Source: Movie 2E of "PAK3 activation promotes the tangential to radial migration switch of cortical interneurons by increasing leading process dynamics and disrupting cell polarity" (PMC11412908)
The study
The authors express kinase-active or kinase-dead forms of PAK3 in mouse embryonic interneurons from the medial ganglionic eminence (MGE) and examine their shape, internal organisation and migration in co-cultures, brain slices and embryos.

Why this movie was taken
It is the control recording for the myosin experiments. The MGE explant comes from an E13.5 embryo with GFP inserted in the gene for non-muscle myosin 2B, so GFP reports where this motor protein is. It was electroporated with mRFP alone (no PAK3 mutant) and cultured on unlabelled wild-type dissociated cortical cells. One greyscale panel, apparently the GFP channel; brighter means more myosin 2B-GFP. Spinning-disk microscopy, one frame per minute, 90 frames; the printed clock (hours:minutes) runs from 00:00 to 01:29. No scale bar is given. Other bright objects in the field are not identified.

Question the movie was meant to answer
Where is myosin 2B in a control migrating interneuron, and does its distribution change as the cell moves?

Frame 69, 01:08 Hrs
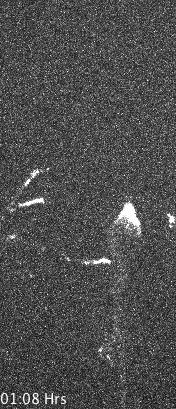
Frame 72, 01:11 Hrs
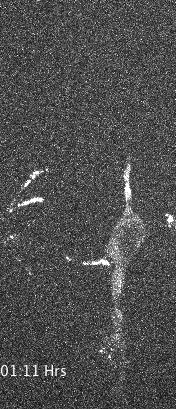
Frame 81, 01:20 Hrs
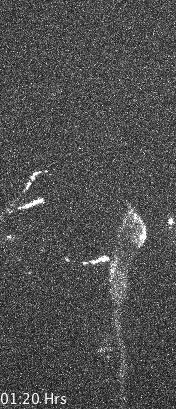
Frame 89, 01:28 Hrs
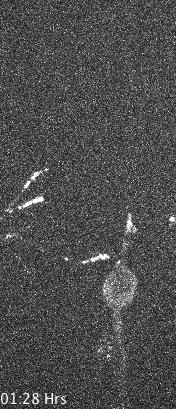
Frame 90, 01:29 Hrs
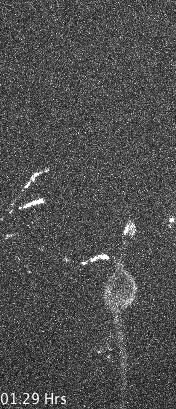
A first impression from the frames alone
The nucleus leaves its myosin 2B-rich rear behind and keeps advancing. Seen: a dense rear cap forms as the jump starts (frame 82), but by frames 84-89 the myosin-rich material stays near the old rear while the rounded nuclear region moves more than its own length ahead, joined only by a thinning stalk. A similar separation occurs in frames 23-26. Known: rear actomyosin contraction and forward pulling have both been proposed to move the nucleus in migrating neurons. Inference: rear contraction may start the step, while pulling, adhesion release or squeezing at the neck finishes it. One cell may thus use different force arrangements in different jumps, because in the third jump (frames 65-69) the cap stays against the nucleus.

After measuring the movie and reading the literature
Contractile rear cap becomes the neuron's tail remnant
In all three clean nuclear steps of one filmed migrating brain neuron, the myosin-rich cap behind the nucleus ended as a separate bright bead in the thin tail, a stage the source paper already draws in its figure.

What cannot be tested comes first. The movie has one channel and one optical view, so what moves the nucleus, and whether faint myosin remains on it out of focus, stay open. No second control movie exists.

A migrating cortical interneuron moves its nucleus in jumps, and a dense cap of myosin 2B forms behind the nucleus. The first reader saw the nucleus leave this cap in the last jump. That is there. The cap sits against the nucleus at frames 81-82, then stays at y 220-229 while the nuclear centre goes from 230 to 286; their distance grows from 9.5-17 to about 60 px, twice a nuclear length. A clear gap opens at frames 84-85; at 83 the stretched nucleus still touches the cap. Half to three quarters of the travel is done by then.

The same separation ends 3 of 3 clean steps of this cell: jump 1 (15 to 54 px, frames 22-25), jump 4, and, against the first reader's contrast, jump 3 (20 to 60 px, frames 68-73), where the nucleus has stopped and the cap slides backwards. In jumps 1 and 3 the bead later returns to the nucleus, so it stays attached.

Several results limit this. Two short cap pulses (frames 39-40, 44) gave no bead. In jump 1 an arc of myosin stayed on the nuclear rear, and in jump 4 a second blob lay in between. GFP in front rises and rear GFP falls in fixed regions, but the cell body moves between those regions and total GFP falls by about 44%, so a transfer of myosin is not shown. Drift and splicing are excluded.

In the PAK3 kinase-dead movie, 2 of 3 steps of the labelled cell leave a bead, one does not, and one neighbour without visible mRFP does. The kinase-active movie is ambiguous. All by eye.

The source paper already shows this: Figure 2E prints jump 1 of this cell and Figure 2F draws the tail in pattern 3. The supplement legend links rear cap to fast movement; the Figure S2 image was not seen. An independent interneuron paper ends the cycle with an actin spot at the base of the retracting trailing process, and a review lists rear squeezing and forward pulling together. The original rear-contraction papers could not be opened.

My reading: the bead is the contracted cap in a retracting tail, the ordinary close of the cycle (about 80%, this cell). Only the variable moment of separation, 2 steps against 1, is left, and its meaning is untested.

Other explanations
1. Different jumps use different force arrangements (first reader). For: contact ends before the nucleus stops in jumps 1 and 4 (2 of 3) and after it stops in jump 3 (1 of 3). Against: all 3 end in the same separation; no force measured; n=1 cell. About 12%.
2. Front pulling finishes the step. For: a bright front crescent at f83-86; the paper links pattern 3 to intermediate speed. Against: the leading swelling was already bright at f79-81, and the front ROI rise is confounded by the arriving cell body. About 40% as a contribution, untested.
3. Out-of-focus or faint myosin stays on the nuclear rear. For: arc in jump 1, blob in jump 4, and total GFP in the corridor falls by about 44%, which could be focus change. Against: the body rim stays sharp in f87-88. About 20% as a partial account; no 3D data to exclude it.
4. Passive rounding of a stretched nucleus. For: dark region elongated at f82-83, round by f87-90. About 30% as a contribution to the last pixels.
5. Splice or drift. Excluded by a check and stationary neighbours; about 2%.

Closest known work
Nearest opened: PMC11412908 (source): same cell and same stage shown and drawn. Nearest independent opened: PMC4086047 (DISC1, passages): rear actin cup, contraction, then an actin spot at the base of the retracting trailing process; pushing and pulling both considered; F-actin rather than myosin 2B.
PMC7490296 (review, opened): rear squeezing plus forward pulling as cooperating forces.
PMC4522564 (opened, passages): thin trailing processes of MGE cells.
PMC6634617 and PMC6724882 (original rear-contraction papers): tried, not in the open collection.
Left as new: only the per-step timing of separation in 3 steps of one cell.

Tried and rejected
Fixed-corridor kymograph: mixes the lateral nuclear bulge with the leading process. Row-width profile: too coarse (row 238 at f83, 284 at f84). Fixed front/rear ROIs: confounded by the moving cell body, so the front-transfer claim of my first draft is withdrawn. A nucleus-centred front ROI was not run (no calls left). The jump 3 contrast as a difference in kind: rejected, the cap separates at f71-73. S2D1 as a clear repeat: withdrawn, tail colour ambiguous. Other movies were judged by eye only.

